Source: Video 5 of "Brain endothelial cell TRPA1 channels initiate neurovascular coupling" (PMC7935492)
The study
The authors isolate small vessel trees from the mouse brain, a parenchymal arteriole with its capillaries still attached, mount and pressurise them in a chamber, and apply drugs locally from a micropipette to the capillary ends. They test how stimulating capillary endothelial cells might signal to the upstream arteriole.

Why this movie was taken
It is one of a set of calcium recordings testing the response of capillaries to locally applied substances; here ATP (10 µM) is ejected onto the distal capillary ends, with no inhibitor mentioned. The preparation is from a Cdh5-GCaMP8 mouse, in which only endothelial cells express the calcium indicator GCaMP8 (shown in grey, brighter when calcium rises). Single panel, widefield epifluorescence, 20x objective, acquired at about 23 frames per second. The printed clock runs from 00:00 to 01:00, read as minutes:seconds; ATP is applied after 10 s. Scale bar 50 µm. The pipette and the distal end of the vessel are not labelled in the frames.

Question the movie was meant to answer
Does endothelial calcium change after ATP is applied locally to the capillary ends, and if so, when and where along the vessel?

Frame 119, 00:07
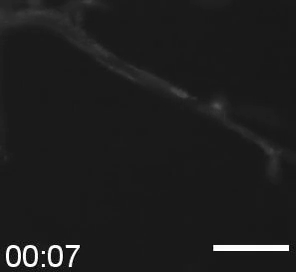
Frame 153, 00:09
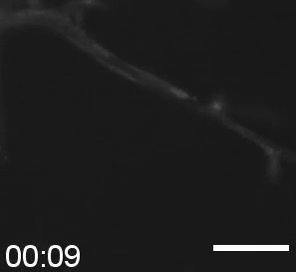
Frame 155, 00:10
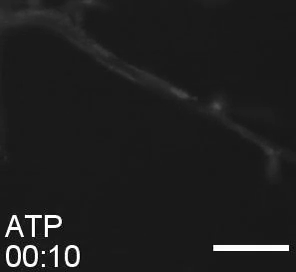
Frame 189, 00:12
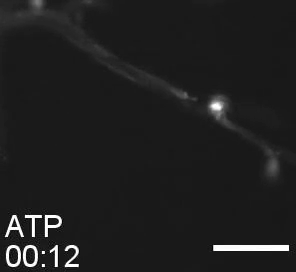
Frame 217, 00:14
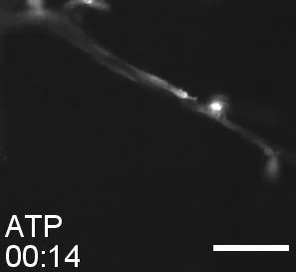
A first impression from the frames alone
Branch openings or branch ends respond first, wherever they lie on the tree. Seen: the spot rises about 1 s after ejection starts. The side arm and a side branch more than 100 µm upstream follow about 0.5 s later, and a second side branch by 00:14. Most arteriole wall between them is still near baseline at 00:12. Inference: the early sites share being branches, ends or junctions more than being close to one another. Capillary-type endothelium in branches may carry more P2X receptors. Alternatively, torn or closed stumps may be more exposed because their mural cover or basement membrane is disturbed. If identity sets the order, ATP sensitivity would switch at branch mouths rather than grade along the trunk. Exposure to the plume remains a full alternative.

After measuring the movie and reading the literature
ATP starts calcium at several separate vessel sites
In one recording of an isolated brain vessel tree puffed with ATP, calcium began at several separate places, one about 170 µm from the drawn pipette tip, while a short stretch of capillary about 31 µm from the tip waited until 7 s after the puff began; being a branch or an end did not predict who went first, and the cause is untested.

The study puffs ATP near one end of an isolated brain vessel tree and reads endothelial calcium as a signal passing from capillary to arteriole. The first reader saw scattered early sites and proposed that branches or ends respond first. Neither local ATP nor cell identity was measured in this tree, so cause stays open.

The scatter is real in this one movie. The spot rises at 11.35 s, the side arm and an upstream branch at 11.74 s, a second branch at 12.78 s, while trunk between starts near 14 s. All three side structures traced brighten from their outer end or the frame edge inward. The far branch was therefore not fed by a calcium wave along the visible trunk.

The branch rule fails. Only 4 of 10 branch, end or junction ROIs precede the trunk; 4 are later and 2 show nothing, one being too dim to count. Branch and trunk onsets do not differ clearly (p=0.14). None of the three other responding movies supports the rule apart from closeness to the pipette. Separate starts are clear in one of them, AITC, and only suggestive in the tree filmed twice.

Figure 5E adds the pipette outline. About 31 µm from its drawn tip, a capillary stretch only about 8 µm long waits until about 17 s, even after motion correction, while parts of the same capillary on either side rise at 11.5 and 13.2 s. Distance does not order the sites overall (rho -0.01), though trunk sites alone lean that way (rho 0.60, p=0.05). The capillary was pushed by 10.2 s, which shows flow, not ATP contact.

Delivery may explain much. Dye in another preparation spread about 170 µm within a second, enough to reach the far branch. Pipette depth and jet direction are unknown. My reading is broad or off-screen delivery to cells that respond unequally, then local spread, at about even odds; delivery geometry alone is the main rival.

The paper shows these pixels, but its ROIs cover spot and trunk only, its kinetics supplement gives only means, and no passage read describes separate starts. Sensitive endothelial clusters that launch waves are known in carotid artery. PPADS abolishes the response in this tree, though without the same jet displacement. What remains is a caution from one tree: a velocity between chosen regions assumes one moving front. Uniform ATP, and dye in the pipette on the same tree, would decide.

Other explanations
1. Plume arrival and three-dimensional geometry alone, about 30%. For: dye reach, trunk trend with distance, side arm under the drawn pipette. Against: neighbouring capillary points at equal drawn distance differ by over 5 s. Not excluded.
2. Branch or capillary identity with more P2X, about 5%. For: three early structures lie off the trunk. Against: 4 of 10 branch-type ROIs are late and at least 1 bright enough is silent; a capillary stretch starts last but for one trunk point's similar lateness (x=5, 16.28 s). In AITC video 3 the direct agonist target is TRPA1, yet an upstream site is early; the paper holds that AITC spread itself uses P2X, so this does not exclude P2X.
3. Torn or closed stumps more exposed, about 8%. For: spot and side arm may be stumps. Against: other ends late or weak. No stain.
4. Calcium wave along the visible trunk feeding branch 1, under 3%: trunk between starts about 2 s later and branch 1 fills from the edge. Electrical conduction was not measured, about 2%.
5. Motion or focus artefact, about 2%. Shifts of about 0.5 to 1.2 px cannot give 2 to 5-fold rises; the late stretch persists after motion correction.

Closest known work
Nearest opened: PMC4836367, Wilson 2016, intact pressurised rat carotid: endothelial cells differ over three orders of magnitude in acetylcholine sensitivity, cluster, and send waves (43 µm/s) to neighbours. Same: scattered sensitive sites starting local spread. Differs: large artery, IP3-store signal, suramin did not stop its waves. Left as new: one brain microvessel tree with several separate starts and one late short stretch, cause untested.
PMC7935492 (opened): same movie; propagation reported, separate starts not described in passages read.
PMC12621180 (opened): heterogeneous agonist-specific endothelial clusters in arteries and veins; not brain microvessels.
PMC6971292 (opened): precapillary sphincters at arteriole branch points; anatomy only for this purpose.
PMC3531288 (abstract only): branch geometry affects calcium waves in cultured endothelium.
Remembered, not found in two searches: pacemaker endothelial cells at lung capillary branch points; a lead only.

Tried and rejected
Distance from drawn tip: rho -0.01 over 22 sites, but 0.60 (p=0.05) for trunk sites alone, which favours delivery or a travelling front. Branch versus trunk p=0.14. My earlier claim that separate starts occur in 3 of 3 other movies was too wide: path onsets make it 1 clear, and one tree (two movies) suggestive. My earlier claim that the whole near capillary is late was too wide: about 8 µm is clearly late. The rho 0.76 between videos 7 and 9 uses neighbouring sites, so its p value is not relied on. Trunk points near x=20-50 (12.65-13.04 s) may carry glow from branch 1. Video 7's first apparent site, a tip at lower right, seems to have moved into view. PPADS movie: near capillary moved under 0.1 px against 0.2-0.6 px in control, so equal delivery is unproven; video 7 responded with little motion, so this does not prove failed delivery. First motion script failed and was rerun. Dye far values after 13 s (721 µm) judged noise.

